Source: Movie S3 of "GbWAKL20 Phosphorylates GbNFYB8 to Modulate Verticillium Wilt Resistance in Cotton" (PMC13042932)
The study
The authors examine what GbWAKL20 does in cotton facing the fungus Verticillium dahliae, using gene silencing, overexpression in Arabidopsis, protein interaction tests and imaging of the tagged protein in living leaf cells.

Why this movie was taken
It is one of four time-lapse movies (S1-S4) on the subcellular distribution of GbWAKL20. A 35S-driven GbWAKL20-GFP fusion (green) is transiently expressed in Nicotiana benthamiana leaf epidermal cells by Agrobacterium infiltration, together with a red organelle marker; confocal imaging in this study was done three days after infiltration. The paper used plasma membrane (AtPIP2A), Golgi, ER and nuclear markers; the file does not say which one is red here. No fungal treatment is mentioned. Four panels: red marker (top left), green GFP (top right), transmitted light (bottom left), merge (bottom right, with yellow arrows added by the authors). Scale bar 50 µm. Frame interval and total time are not given.

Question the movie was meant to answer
Where is GbWAKL20-GFP in the cell relative to the red marker, and does its distribution change over time?

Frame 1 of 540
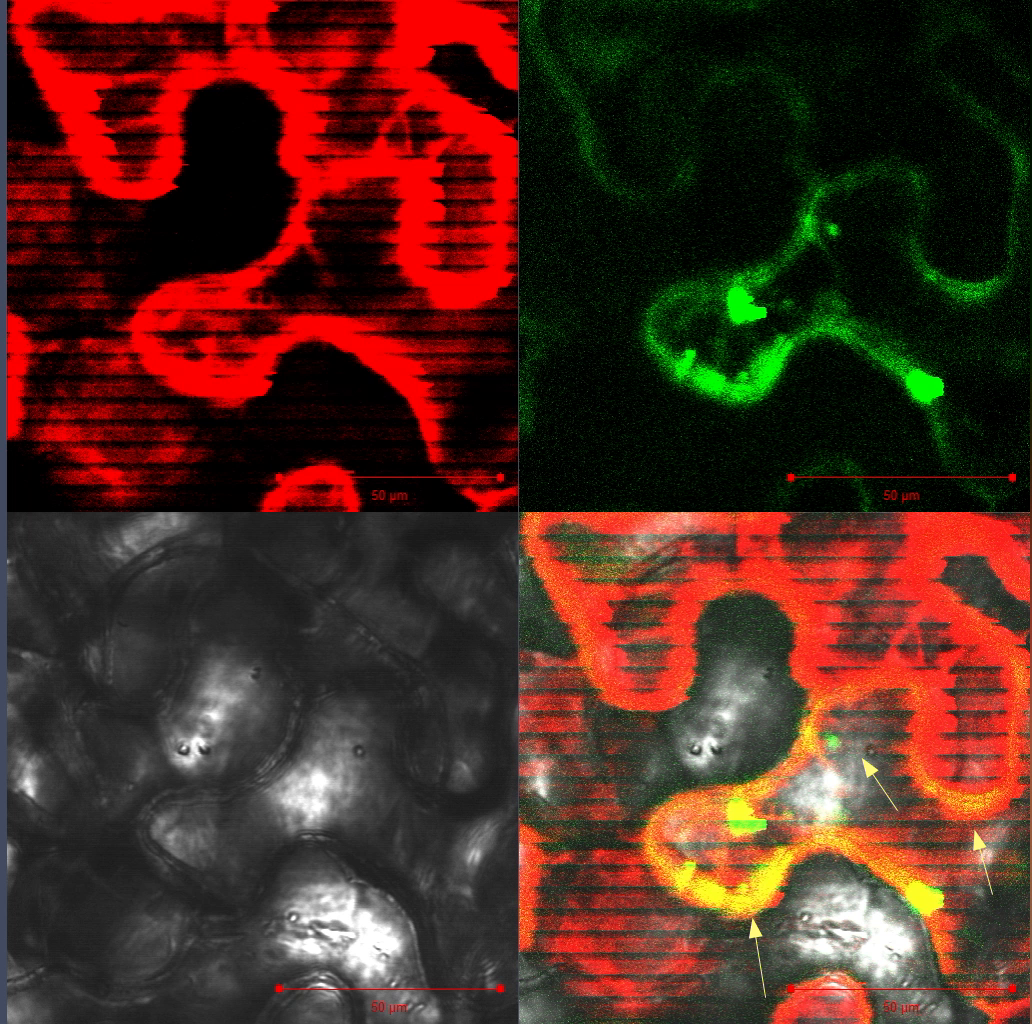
Leaf epidermal pavement cells interlock through deep lobes, and a large central vacuole presses their cytoplasm into a thin layer against the plasma membrane. Actin and myosin normally keep this layer and the strands crossing the vacuole streaming. A membrane receptor-like kinase such as GbWAKL20 would be expected to enter the ER, pass through the Golgi and reach the plasma membrane, where its outer domain could sense the wall; endocytosis can bring such receptors back. The movie asks which of these compartments hold the fusion protein, and whether it moves between them.

Here GbWAKL20-GFP outlines the lobes and also concentrates in several bodies, the largest about 8 µm across, along the periphery of one strongly expressing lobe and its neck. These are far larger than single Golgi stacks, so they may be clustered compartments, cytoplasmic pockets or overexpression aggregates. A smaller spot lies inside the outline with little marker signal. Fainter outlines elsewhere suggest uneven transient expression.

The organelle marker follows the same periphery and thin internal strands, which suggests some of it is in ER or cytoplasm, though its identity is unknown. Because its signal is saturated and the cortical layer is so thin, the overlap cannot separate plasma membrane from adjacent cytoplasm.

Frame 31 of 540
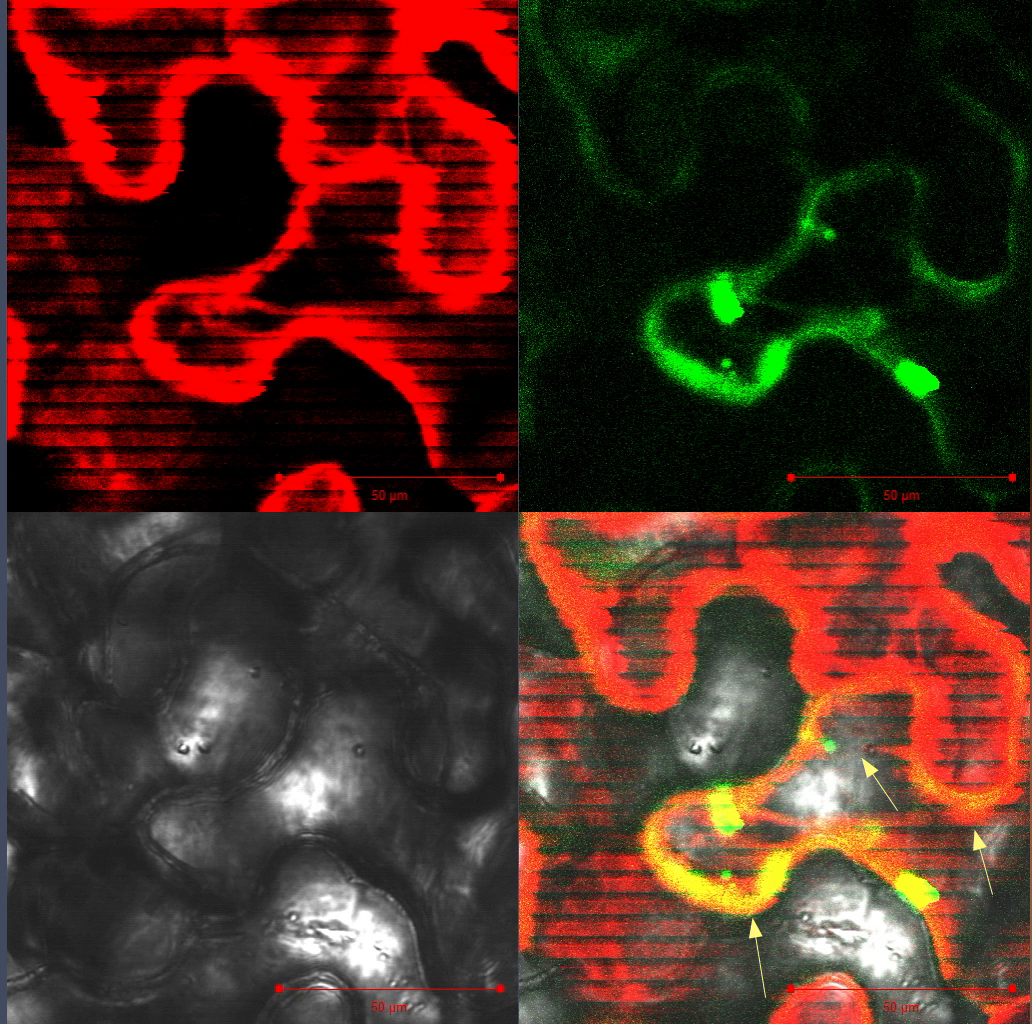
The cytoplasm of the strongly expressing cell is being rearranged while its walls stay put, most likely by actomyosin streaming. A thin strand bridging the mouth of the lobe becomes distinct, carrying the marker and faint GbWAKL20-GFP, while a branch below the junction fades. Transvacuolar strands are bounded by tonoplast, so this supports some marker, and probably some fusion protein, being in ER or cytosol rather than only at the plasma membrane. The largest movement is a faint GFP patch that slides about 10 µm along the neck's cortex, away from the lobe, so cortical cytoplasm carries fusion protein too.

The large GFP bodies move with this layer: the one on the upper rim shifts about 4 µm and changes shape, and the one along the neck shifts about 3 µm. They are therefore not anchored to the wall, and their changing shape fits deformable cytoplasm or clustered membranes better than rigid aggregates. The patch on the lower rim spreads into a smoother band, and a small round spot settles just inside it, perhaps a vesicle cluster. The GFP outline persists, so nothing here shows net transfer to or from the plasma membrane.

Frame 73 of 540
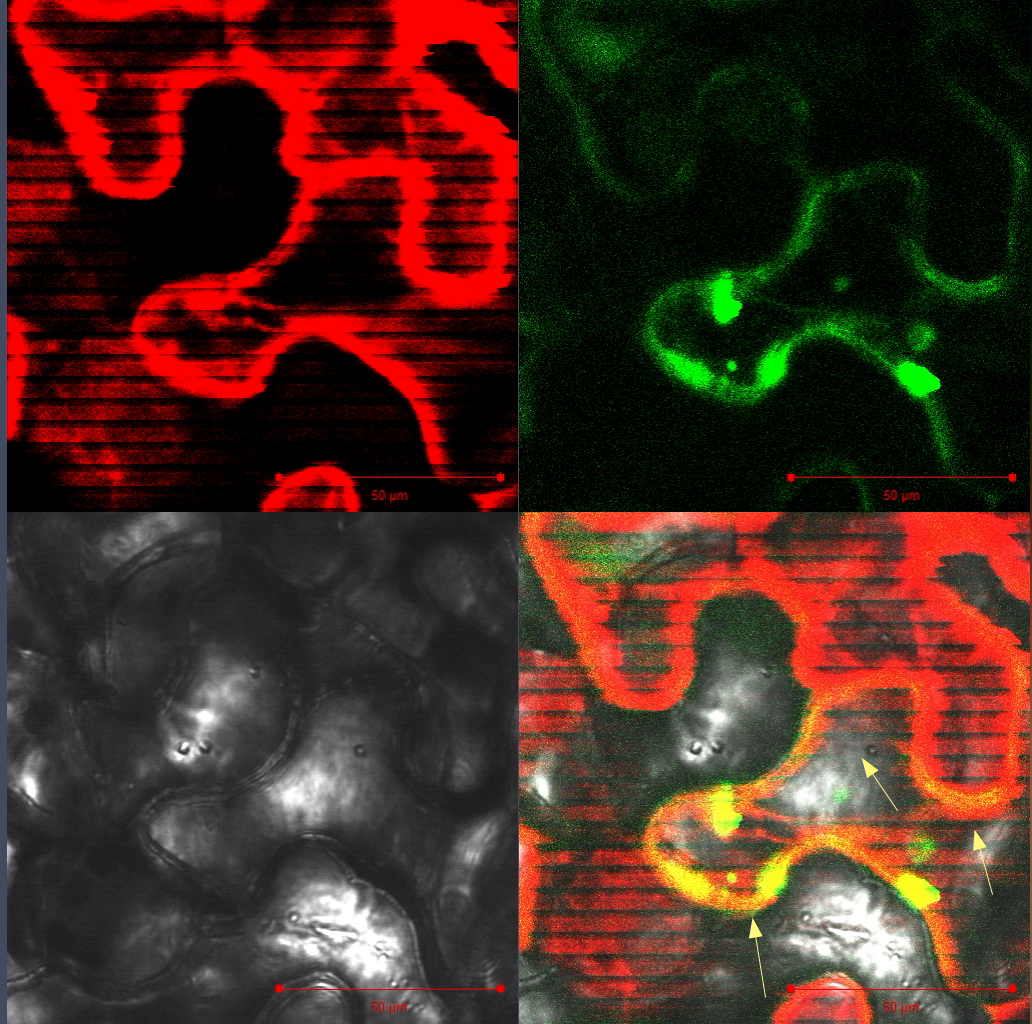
Some GbWAKL20-GFP compartments are now travelling through the cell interior while the plasma-membrane-side outline holds steady. The small body beside the upper neck stays close to the cortex for most of the interval, then appears to leave it abruptly: a fainter spot turns up about 11 µm deeper. The faint patch on the opposite side of the neck becomes a discrete rounded body, some 5 µm across, about 11 µm away beside the large neck body. Both carry little marker, so they are probably membrane compartments or vesicle clusters distinct from the marked organelle. Streaming could carry them; endocytosis is not shown, and the fainter spot may be partly out of focus.

The large upper and neck bodies barely move, so they are less mobile than the previous interval suggested and may be loosely tethered. The lower-rim band separates again into two patches, consistent with cortical cytoplasm redistributing. At the lobe mouth, marker-bearing strands surround a rounded, marker-free space, probably vacuole, then reshape into a fork.

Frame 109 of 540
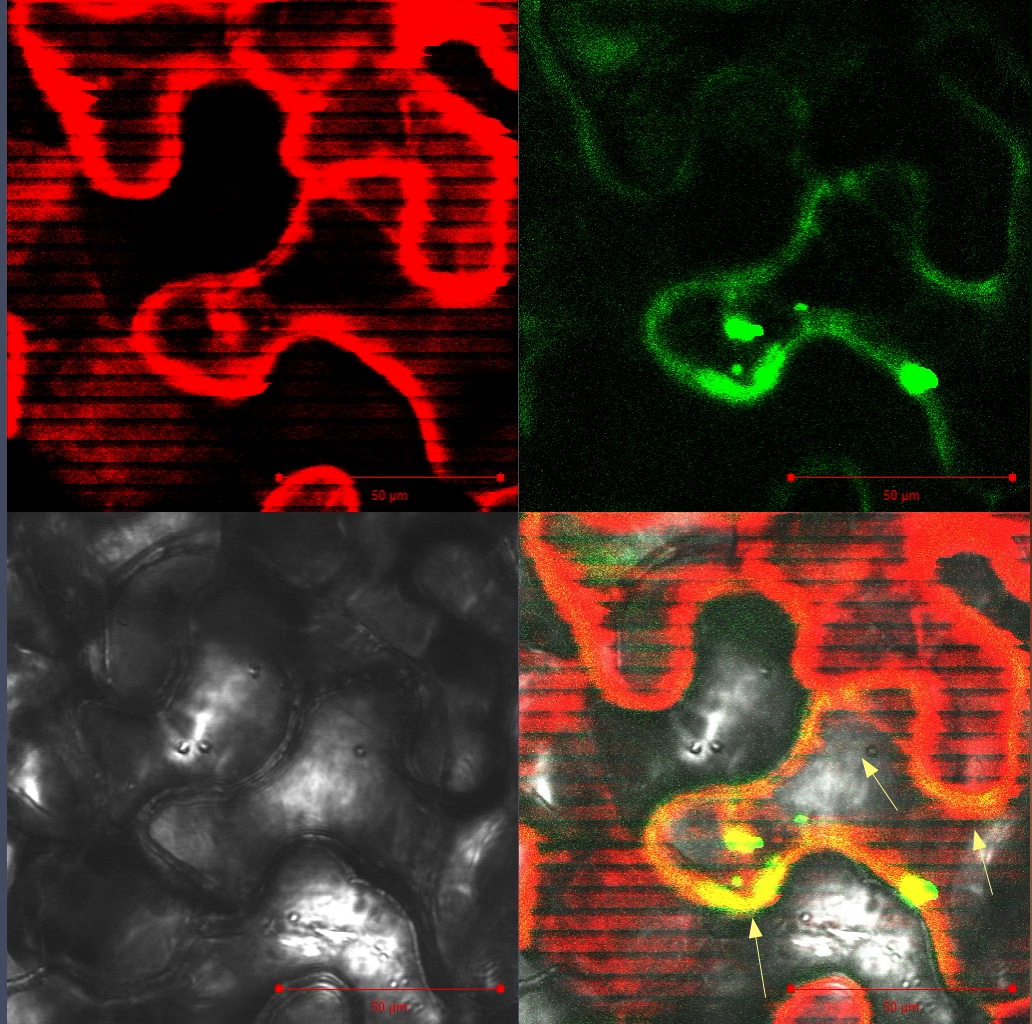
Streaming is now carrying GbWAKL20-GFP bodies in opposite directions, as separate actomyosin-driven strands could do. The rounded body beside the neck hardly moves at first, then accelerates and leaves the field, away from the lobe. The deeper spot, probably the same compartment as before, approaches the neck cortex, sharpens, then slides roughly 14 µm toward the lobe mouth, fastest at the end.

The large upper-rim body pushes out a smaller piece that briefly looks separate, rejoins it, and the whole then pulls off the rim, ending about 8 µm from where it started. Any tether there was temporary. Its rejoining favours deformable, clustered membranes or cytoplasm over a rigid aggregate, and marker gathers into a patch around it, suggesting it travels in marker-bearing cytoplasm. The neck body stays put, so anchoring differs between bodies.

Along the lower rim, GFP gathers toward the lobe base. The outline persists, so relocation of bodies is clear, but endocytosis or delivery to the plasma membrane is not.

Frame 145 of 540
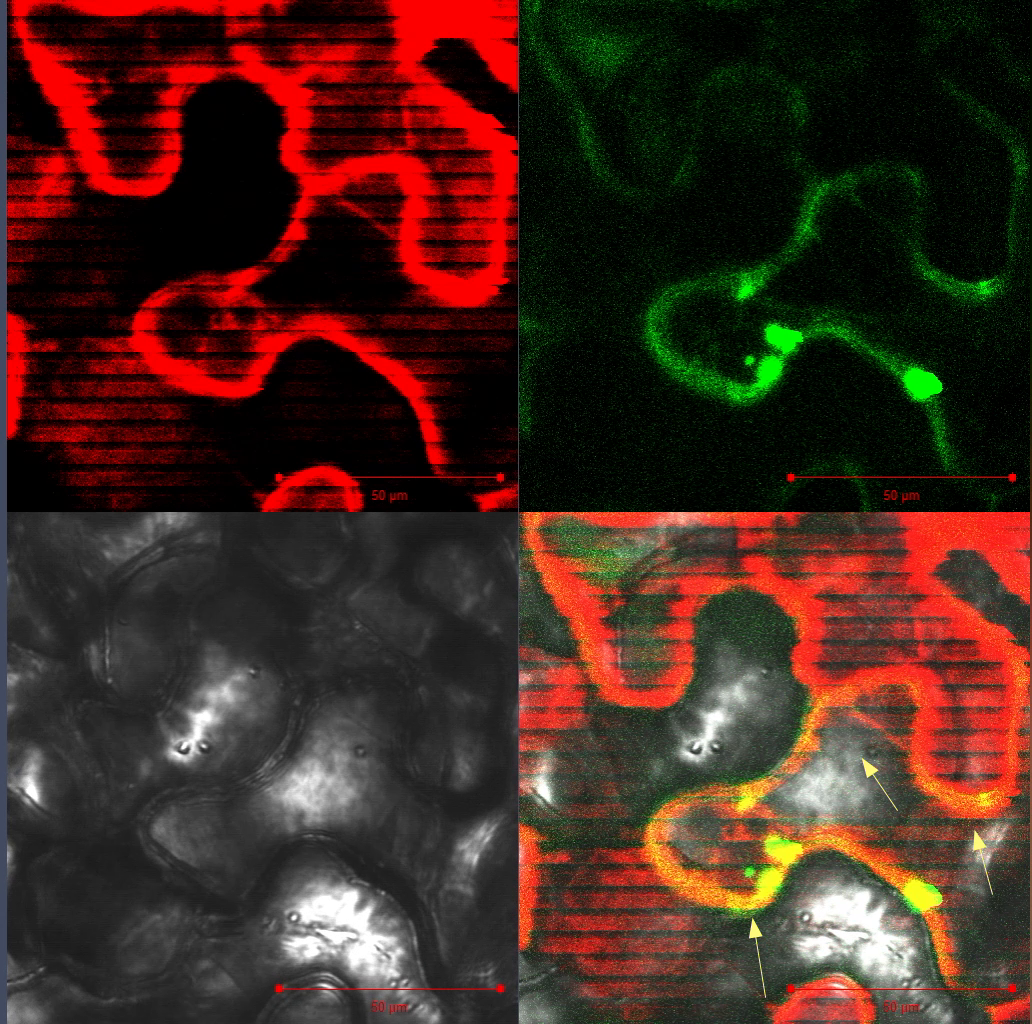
GbWAKL20-GFP bodies are now collecting at the base of the lobe, where streaming strands probably converge on the cortical cytoplasm. The large body that left the upper rim crosses the lobe interior, about 9 µm in all, and meets the lower-rim GFP early on. Their joint outline changes shape, then two lumps show again, so they probably cluster without fully fusing. Meanwhile the farther lower-rim patch dims, fitting movement toward the base or out of focus. The small round spot drifts alongside but remains separate.

The marker patch that surrounded the travelling body breaks into thin strands and does not clearly follow it, which weakens my earlier suggestion that they travel together. The small spot at the lobe mouth fades as GFP brightens on the upper rim; it may have crossed there, but its path is not resolved. The neck body barely moves.

A straight strand from the upper junction to the right-hand lobe keeps its marker throughout, while the GFP on it stays faint and comes and goes, so little fusion protein travels there. GFP also concentrates at the tip of the right-hand lobe, while the peripheral outline persists.

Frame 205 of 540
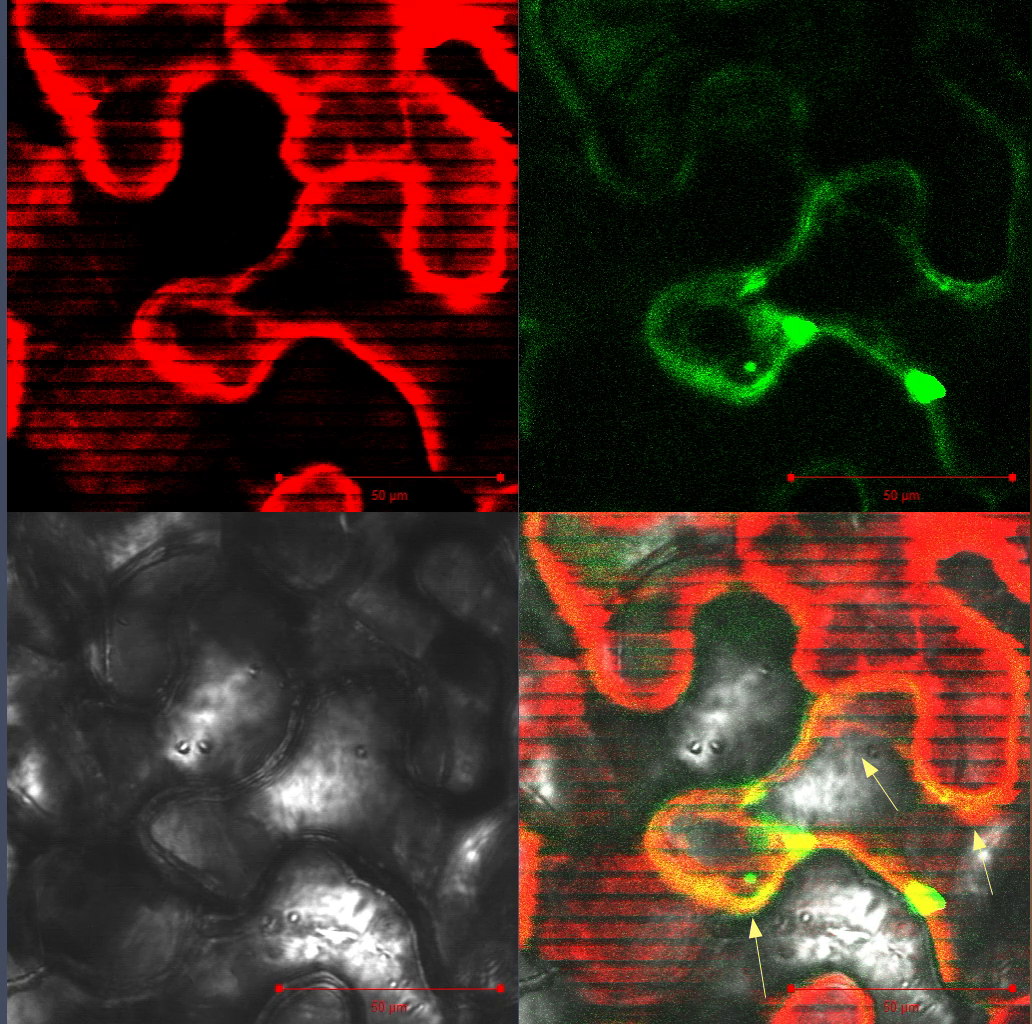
The clustered GbWAKL20-GFP bodies at the lobe base are being remodelled into one deformable mass, probably by streaming pulling on membranes or cytoplasm packed there. The two lumps lose their separate outlines early, and the lower one is drawn in or disperses along the rim. The combined body becomes compact, shifts about 4 µm toward the neck, and late on spreads a fan of weaker GFP into the lobe mouth. My earlier view that the lumps stay distinct no longer holds, although fusion and tight packing look alike here. The small round spot stays separate.

A weaker GFP patch re-forms on the rim near the lobe tip and slides roughly 15 µm back along the lower cortex toward the base, so the cortical layer itself flows.

Marker-bearing threads in the lobe reorganize into a band across its mouth, leaving a rounded, marker-poor space behind it, probably vacuole. The GFP fan lies partly beside this band but is relatively marker-poor, so the two signals do not match fully. Near the upper junction, the straight strand is lost and shorter branches form.

The upper-rim patch shrinks, and GFP at the right-hand lobe tip redistributes along the cortex. The neck body and peripheral outline persist, so net exchange with the plasma membrane remains unshown.

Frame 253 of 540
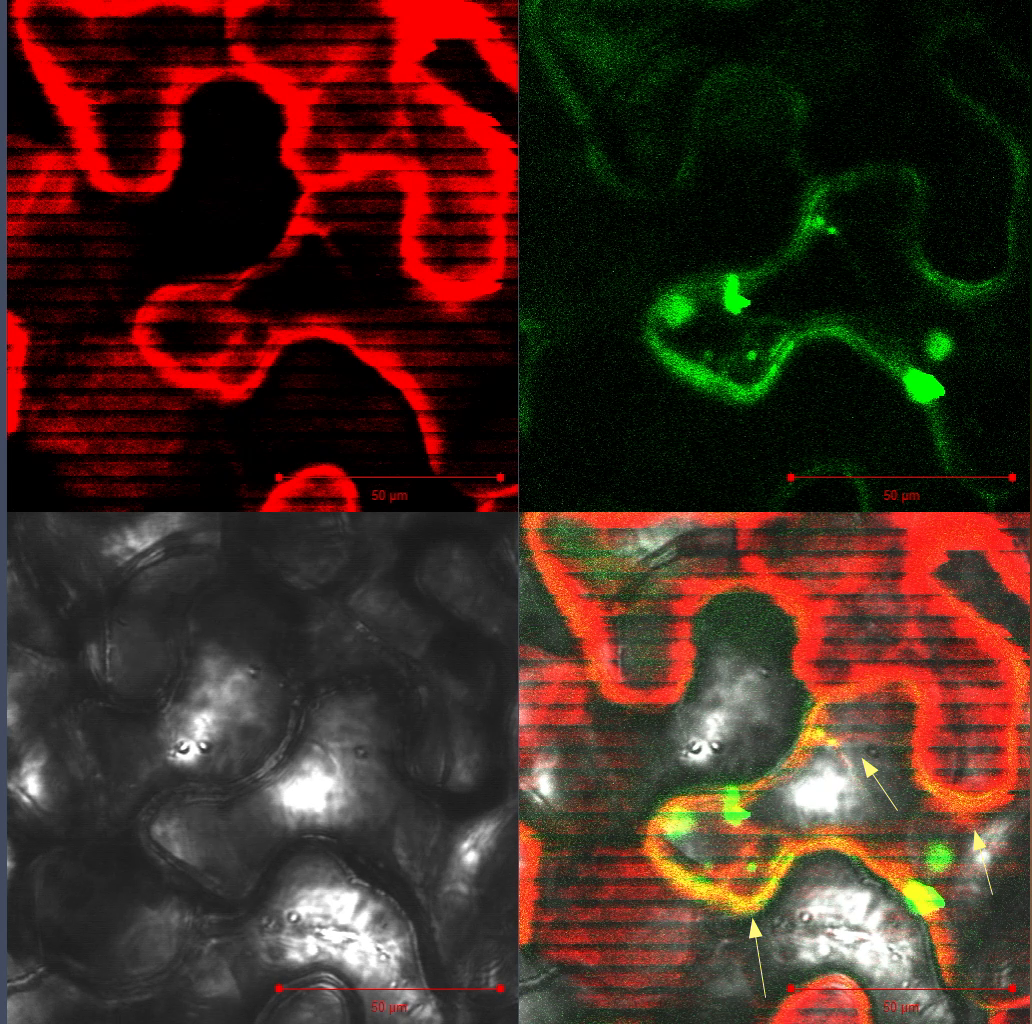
The clustered GbWAKL20-GFP mass at the lobe base comes apart into three bodies that streaming carries along different routes, so it was a cluster of separable compartments rather than a truly fused one, as I had suggested. First, the weaker fan rounds up, detaches and travels about 20 µm toward the lobe tip. The remainder then divides: one piece heads past the neck body without joining it, covering about 22 µm and fastest at the end. The other lingers, then crosses about 15 µm of the lobe mouth late on and joins the small patch already docked on the opposite rim. Such unequal timing fits intermittent capture by separate actomyosin strands better than drift of the whole leaf.

In the open cell interior the departing bodies carry little marker, so they probably differ from the marked organelle. Meanwhile a small GFP spot leaves the right-hand lobe's flank, crosses to the marker-bearing branch near the upper junction, about 25 µm in all, and ends beside a second spot, as the lobe's cortical patch disappears.

The neck body and small round spot barely move, and the GFP outline persists, so the bodies redistribute without demonstrated exchange with the plasma membrane.

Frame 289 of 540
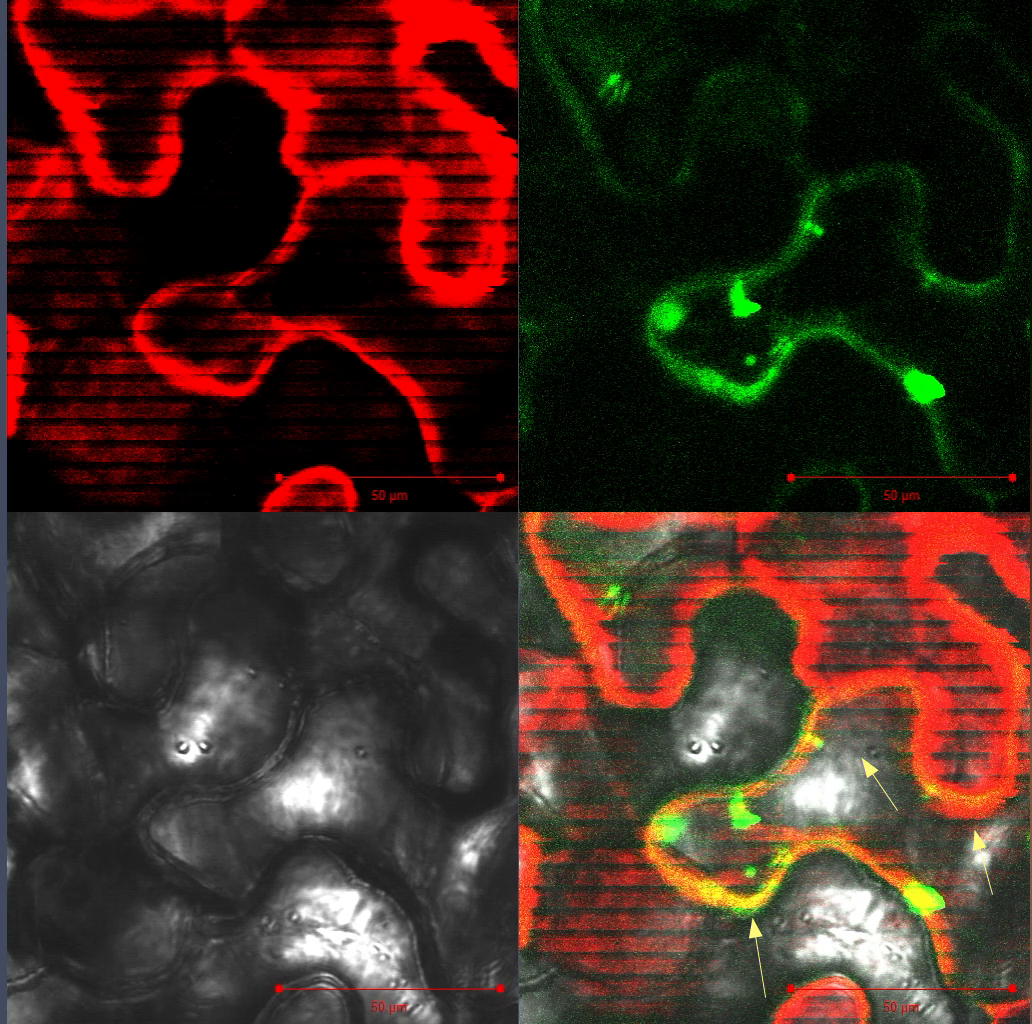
The three bodies released from the lobe base now behave differently, as expected if each is held or carried by its own part of the cytoplasm. The one beyond the neck streams about 20 µm further and leaves the field early. The one that reached the upper rim stays there with only small shape changes, while the lobe-tip body settles about 2 µm closer to the cortex and becomes more compact. Streaming therefore seems to alternate with temporary docking, perhaps where strands join cortical cytoplasm.

Near the upper junction, the marker-bearing branch withdraws and the two GbWAKL20-GFP spots gather into one short body at the cortex, probably carried by, or left behind from, that collapsing strand.

Late on, a GFP body appears inside a weakly expressing cell, apparently a neighbour, so such compartments are not limited to the brightest cell; its comb-like edges suggest fast movement during scanning. The neck body and peripheral outline persist, so plasma membrane exchange remains undemonstrated.

